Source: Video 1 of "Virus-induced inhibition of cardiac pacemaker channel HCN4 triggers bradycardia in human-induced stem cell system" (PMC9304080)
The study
The authors differentiate human induced pluripotent stem cells (line SFS.1-CVB3∆VP0-IRES-Venus, carrying a doxycycline-inducible, non-infectious coxsackievirus B3) into ventricular-like or pacemaker-like heart cells, and ask how the virus affects the pacemaker channel HCN4.

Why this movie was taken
It is part of the basic characterisation of the two cell types, in which their contraction behaviour was compared after about 6 weeks of maturation. The file has no label; the appearance of the culture suggests ventricular-like cells, but pacemaker-like cells cannot be excluded. No virus induction is mentioned for this recording. It is a single panel of transmitted light with no fluorescent marker, so colours report no molecule. The methods say cells went straight from the 37 °C incubator to the microscope and were filmed at 30 Hz; whether this file keeps that rate is not stated (254 frames would be about 8.5 s). No scale bar or clock.

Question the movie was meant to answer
Do these cells move on their own, and if so where, how often and how regularly?

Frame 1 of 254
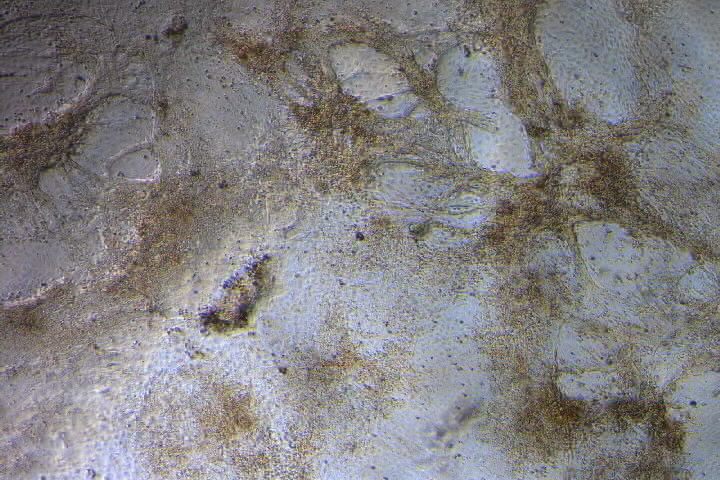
These human iPSC-derived heart cells have matured into a continuous multicellular culture. Thick strands and mounds of densely packed cells form a branching network, and thinner sheets span the rounded spaces between them. With no marker, density and granularity come only from how cells absorb and scatter light, so the thick strands are probably rich in cardiomyocytes and the thin areas may hold flatter, fibroblast-like cells, but neither identity is shown. The taut, fibrous look of strands bordering the spaces suggests tissue that has pulled itself together under tension.

In such cells generally, HCN current and calcium cycling can drive spontaneous depolarisation; L-type calcium entry then triggers calcium release from the sarcoplasmic reticulum, and sarcomeres shorten. Gap junctions pass the action potential on, so one pacing site can drive a whole connected network. Immature ventricular-like cells often beat unprompted too, so beating alone would not identify the subtype.

The movie asks whether this network contracts by itself, where, and how regularly. A single frame cannot say whether the tissue is resting or mid-contraction. The compact dark clump on the thinner sheet, perhaps clustered or dying cells, could serve as a passive marker, dragged whenever neighbouring cells shorten.

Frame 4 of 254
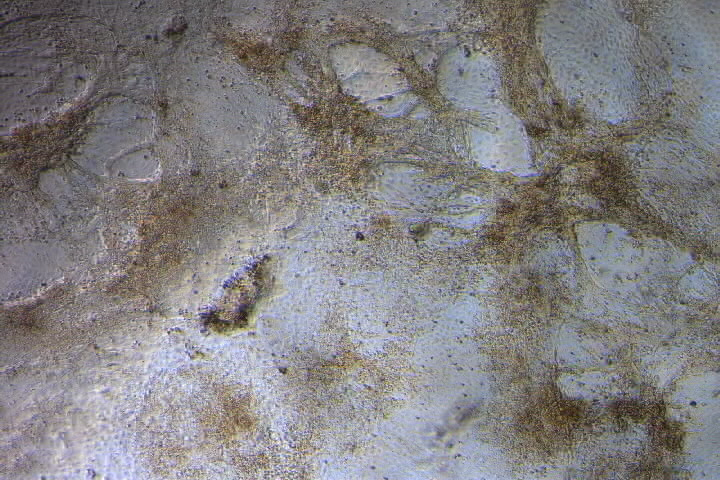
The network is already in the middle of a contraction. The two dense masses at either end of the fibrous bridge stay drawn toward each other through frame 2, then begin to part by frame 4. The mass where the thick strands converge, which I will call the hub, carries most of this movement. The shift is a fraction of one per cent of the field width, so it is easily missed by eye. Cell-poor areas and the dark clump barely move, which rules out a shift of the whole dish.

If the file runs at 30 Hz, this covers about 0.1 s. Cardiomyocytes in the hub have therefore probably just passed their calcium peak, with cross-bridges starting to let go as calcium returns to the sarcoplasmic reticulum; calcium itself is not visible here.

A second territory, the dense strand and granular tissue around the small rounded spaces beyond the dark clump, is also springing back. It relaxes a little ahead of the hub, so the two parts are not perfectly in step.

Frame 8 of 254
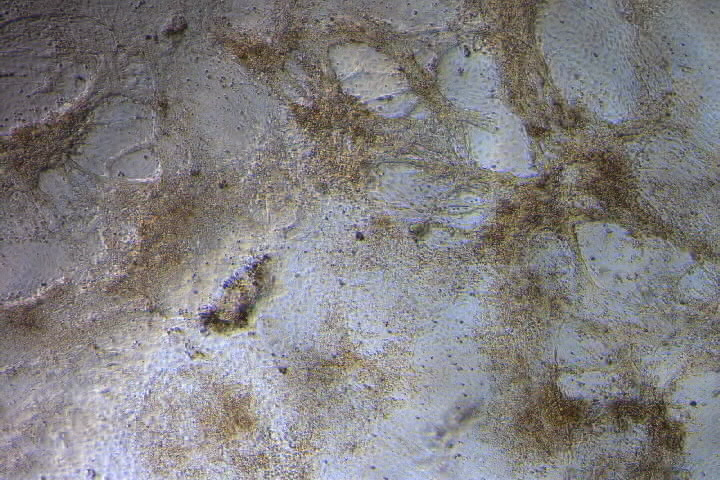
The network completes its relaxation. The hub and the dense mass across the fibrous bridge move apart again, most of the way back within about three frames, and by frame 8 they are nearly at their resting spacing. The fibres of the bridge and the rim of the neighbouring rounded space go back with them. The dark clump and the specks on the thin sheet are not carried along, so the motion is local to the dense strands and the tissue attached to them.

At 30 Hz the fall to half takes place about 0.18 s into the recording, a speed that fits active calcium removal and elastic recoil of cardiomyocytes and the matrix they had loaded. In single iPSC-derived cardiomyocytes, relaxation has been timed at about 0.2 to 0.6 s (PMC3984432), so this is on the quick side. The second territory is already slack. Both regions should now be in diastole, with sarcomeres re-lengthened and, in any pacing cells, the membrane drifting toward threshold; voltage is not visible in transmitted light.

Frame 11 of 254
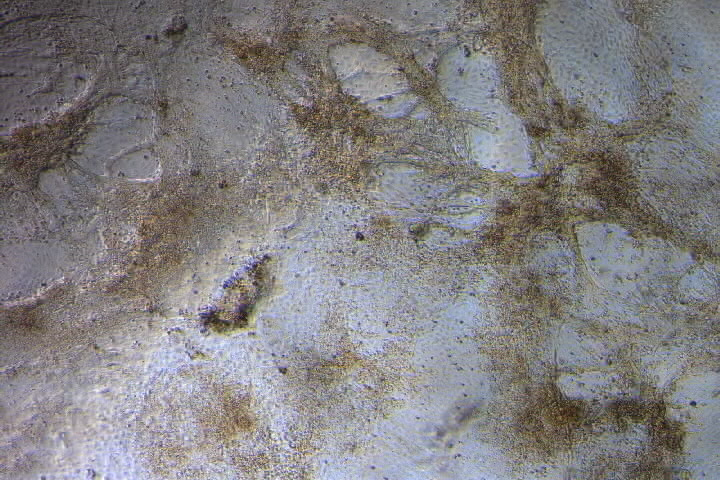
The network has a short diastole, and it may be ending at frame 11. The hub and the mass across the fibrous bridge hold a constant resting spacing from about frame 9, so sarcomeres there are relaxed. The second territory beyond the dark clump is also still.

The exception is the lower dense mass, the one with the taut fold beside it. Its tissue begins to draw inward at about frames 10 and 11, while the hub has not yet moved. If this is the upstroke of a new beat, the excitation may be reaching that mass before the hub, or cells there may simply shorten earlier after a shared action potential. In other iPSC-derived sheets, contraction can start at several sites even when the electrical wave travels from one (PMC7511828), so the first tissue to move need not be the pacing site. At 30 Hz the fully relaxed period is only about 0.1 s, which would imply a fast rhythm.

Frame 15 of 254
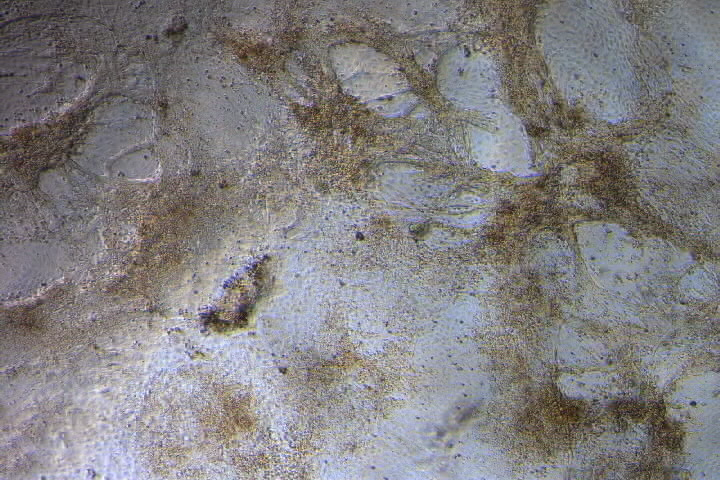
The network contracts spontaneously. The hub and the dense mass on the other side of the fibrous bridge pull toward each other, reaching half of their travel at about frame 13 and full shortening by frames 14 and 15. The bridge and its lens-shaped gap are dragged and redrawn as the load arrives, and the strands leading away from the hub move with it. The masses approach by about a quarter of one per cent of the field width, while the dark clump and thin sheet stay put.

The lower dense mass moved about two frames before the hub, so shortening spreads through this connected tissue in under 0.1 s at 30 Hz. Such close timing suggests cells coupled by gap junctions, although mechanical pulling contributes and the pacing site is not shown. Calcium entry and release probably drive the rise.

The second territory beyond the clump stays slack. The impulse that activates the hub therefore does not bring this territory into contraction on this beat.

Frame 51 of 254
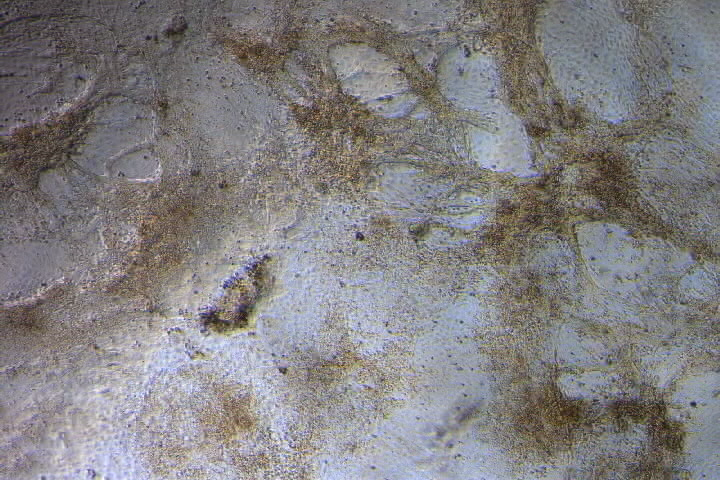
The hub network beats steadily, and the second territory joins in. After the frame 15 contraction relaxes, the hub and its connected strands shorten again at about frames 28 and 43, each time recoiling fully. The three beats are about 14 to 15 frames apart, or 0.5 s at 30 Hz, so one pacing source probably drives this whole connected region.

The second territory beyond the dark clump stays slack through the first two of these beats. It then contracts once, starting near frame 37, about five frames before the hub does. Its shortening lasts about eight frames against five for the hub, so its cells may have a longer calcium transient or action potential, or stiffer surroundings. Because it skips hub beats and moves first when it does join, it is not simply following every impulse from the hub. It may have its own pacing cells, or receive delayed and intermittent conduction.

By frame 51 both regions are relaxed. The overall architecture is unchanged, as expected for small, elastic twitches.

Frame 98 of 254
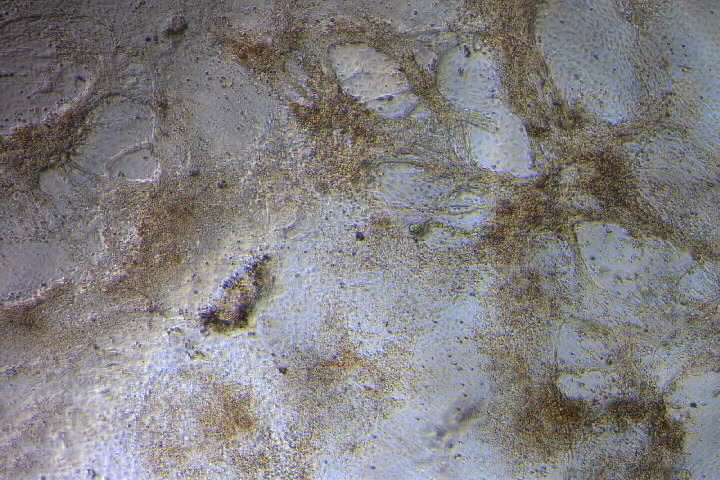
The hub network misses a beat, then resumes. After the contraction near frame 43, the next was due at about frame 58, but the hub stays relaxed until about frame 66. In this pause only the second territory beyond the dark clump contracts, starting near frame 54. The pause is about 1.6 normal intervals, less than the two expected if one beat simply failed to conduct from an undisturbed pacemaker. An impulse from the second territory may have reached the hub's pacing cells and reset them without triggering shortening, though electrical activity is not visible.

The hub then beats at about frames 66, 82 and 97. The second territory skips the first of these and starts three to four frames ahead of the other two. At frame 98 both regions are contracted, with the masses flanking the fibrous bridge pulled together.

The dark clump still does not move with the beats. Its neighbourhood probably contains few strongly contracting cells, so it is a poor marker for the network.

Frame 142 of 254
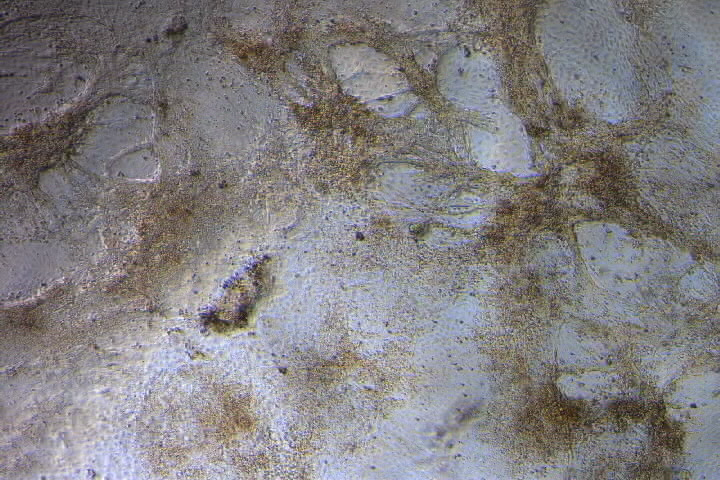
The hub network keeps a regular beat, and the second territory follows a different pattern. The hub contracts at about frames 110, 126 and 141, intervals of 13 to 16 frames. At 30 Hz that is still about two beats per second. The second territory beyond the dark clump misses the first of these, then contracts from about frames 119 and 135, six to seven frames ahead of the hub's matching beats.

This partial match points to weak coupling. The second territory could have its own, slightly slower pacemaker that the hub delays whenever it fires first. Alternatively, each hub impulse could reach it after a long, variable delay and sometimes fail, so that it moves shortly before the next hub beat. Transmitted light cannot separate these.

At frame 142 the hub is near full shortening, while the second territory has just begun to relax. The bridge between the flanking masses is loaded at this moment, so a still taken here is a systolic shape.

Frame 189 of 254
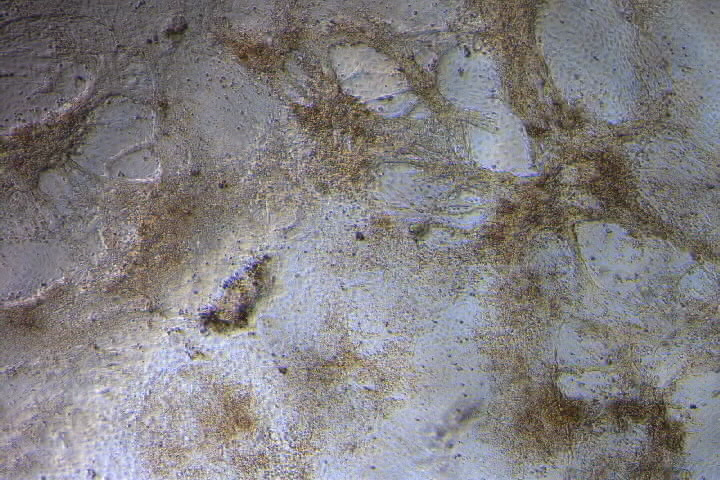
The hub network now beats with a very steady rhythm, at about frames 156, 170 and 185, so neighbouring beats are close to 14.6 frames apart. Each time, the two masses flanking the fibrous bridge draw together by about a quarter of one per cent of the field width. The lens-shaped gap and pointed rim of the neighbouring space are pulled with them, then recoil. The bridge is probably compliant tissue stretched between contracting masses.

The second territory beyond the dark clump skips the first beat and takes part in the next two, starting near frames 164 and 180. Its lead over the hub shrinks from about seven frames to five, since its own interval of about 16 frames is longer than the hub's. That drift is expected if two rhythms of slightly different rate are only loosely coupled, and progressively delayed conduction from the hub could look alike.

At frame 189 the hub is starting to relax, while the second territory is already mostly slack.

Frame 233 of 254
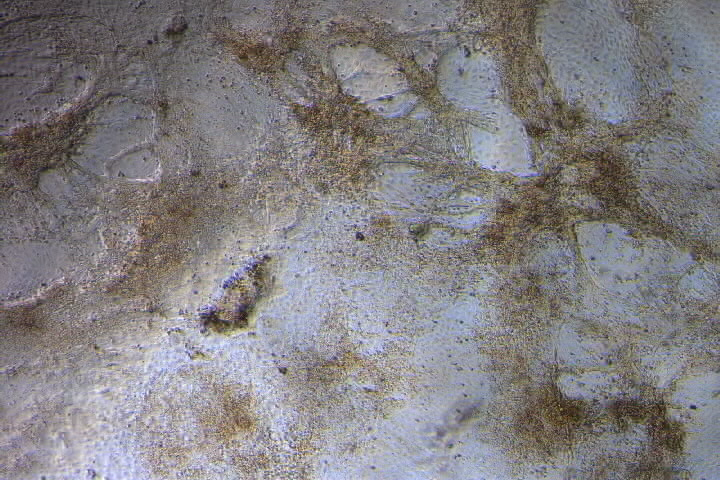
The hub network continues at its steady pace, contracting at about frames 199, 214 and 229. The intervals are within a fraction of a frame of 14.7, or just under 0.5 s at 30 Hz. Such even spacing points to a single dominant pacing source, but it does not show which cells provide it or whether HCN current sets the rate.

The second territory beyond the dark clump contracts from about frames 196 and 224, ahead of the first and third hub beats, and stays slack during the second. Its own spacing is therefore about 28 frames here, nearly twice the hub's. Its missed beats are probably a failure to fire or be excited rather than weak shortening, because the beats it does make are of similar size.

At frame 233 the hub has passed its peak and the masses flanking the fibrous bridge are beginning to part. Resting spacing has been regained after each beat, so the tissue's adhesions and resting tension appear stable.

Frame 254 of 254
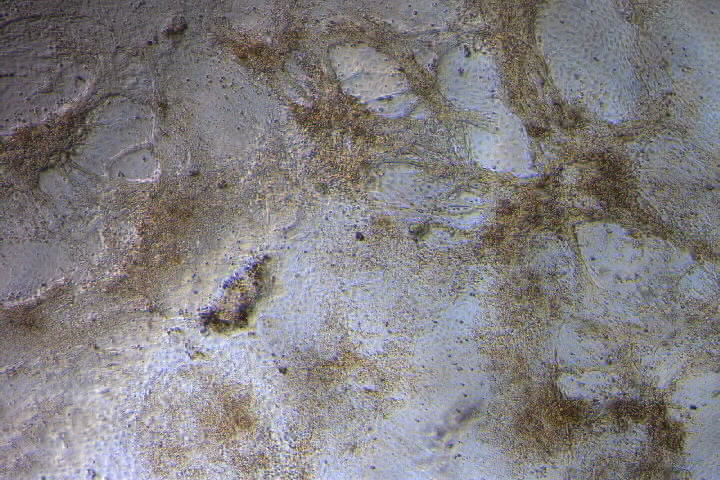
The hub network makes one more beat and ends the recording relaxed, while the second territory ends it contracted. The hub shortens at about frame 243, peaks near 246 and is back at its resting spacing by about frame 251. The second territory beyond the dark clump stays slack during that beat, then starts to contract near frame 249 and is fully shortened at frame 254. One field therefore holds diastolic and systolic tissue together, which shows that the two regions do not share every impulse.

Whether another hub beat would have followed is unknown, because the next was due just after the end of the file.

In about 8.5 s (if filmed at 30 Hz) the cells answered the movie's question by moving on their own, regularly in the hub and intermittently in the second territory. Beating alone cannot identify the subtype or report HCN4 activity. Calcium or voltage imaging would be needed to find where each impulse starts and how it travels between the two.

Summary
The culture beats spontaneously throughout the recording. The main contracting tissue is a connected network centred on a hub, where the thick strands meet, and it includes the dense mass across the fibrous bridge and the lower dense mass. The file opens with this network contracted. It then shortens 16 more times, at about frames 13, 28 and 43, then from frame 66 to 243 about every 13 to 16 frames, with one longer gap of about 23 frames. The movement is small: the two masses flanking the bridge approach by about a quarter of one per cent of the field width and recoil fully, so stills look unchanged.

A second territory, the dense strand and granular tissue around the small rounded spaces beyond the dark clump, beats less often. It starts 11 contractions, each lasting about eight frames against five for the hub. The dark clump and the cell-poor sheet barely move, so dish drift does not explain either rhythm.

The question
Answered for movement: the cells contract on their own, mainly in the dense strands. The hub's usual interval is about 14.7 frames, or about 120 per minute if the file plays at 30 Hz. That rate is uncertain, because the paper's companion recording, a different culture, would then beat near 200 per minute (one cycle per nine frames). In each hub beat the lower dense mass moves about two frames before the hub, but first motion need not mark the pacing site (PMC7511828). The hub is regular apart from one gap; the second territory is irregular, with intervals of about 16 to 28 frames after its first long rest. Neither subtype nor HCN4 activity can be judged from motion.

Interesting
The two regions are only partly synchronised. Nine of the hub's 16 later beats are preceded, by about three to seven frames, by a contraction of the second territory; in the other seven it stays slack. Two pacemakers of slightly different rate may be weakly coupled, so that one delays the other. Conduction from the hub with a growing delay and dropped beats, as in Wenckebach block, could look alike. Confidence is high for the partial synchrony, low for the cause. Wide-field voltage or calcium mapping, a cut between the regions, and a gap-junction blocker would test it.

The hub's only missed beat coincides with a contraction of the second territory alone, near frame 54. The gap is about 1.6 normal intervals, where a single dropped beat would give about two. The neighbouring impulse may have reset the hub's pacing cells without making the hub shorten. Confidence is low from one event. Pacing the second territory at chosen times would test it, and ivabradine would probe how far HCN current sets the recovery.

Many dark specks over the open areas and thin sheets drift slowly in one common direction while the tissue under them keeps its place between beats. They are probably loose dead cells or debris carried by medium, since active migration would not align them. Confidence is high for the drift, moderate for the cause. A gentle rinse, a viability dye and longer tracking would distinguish these.

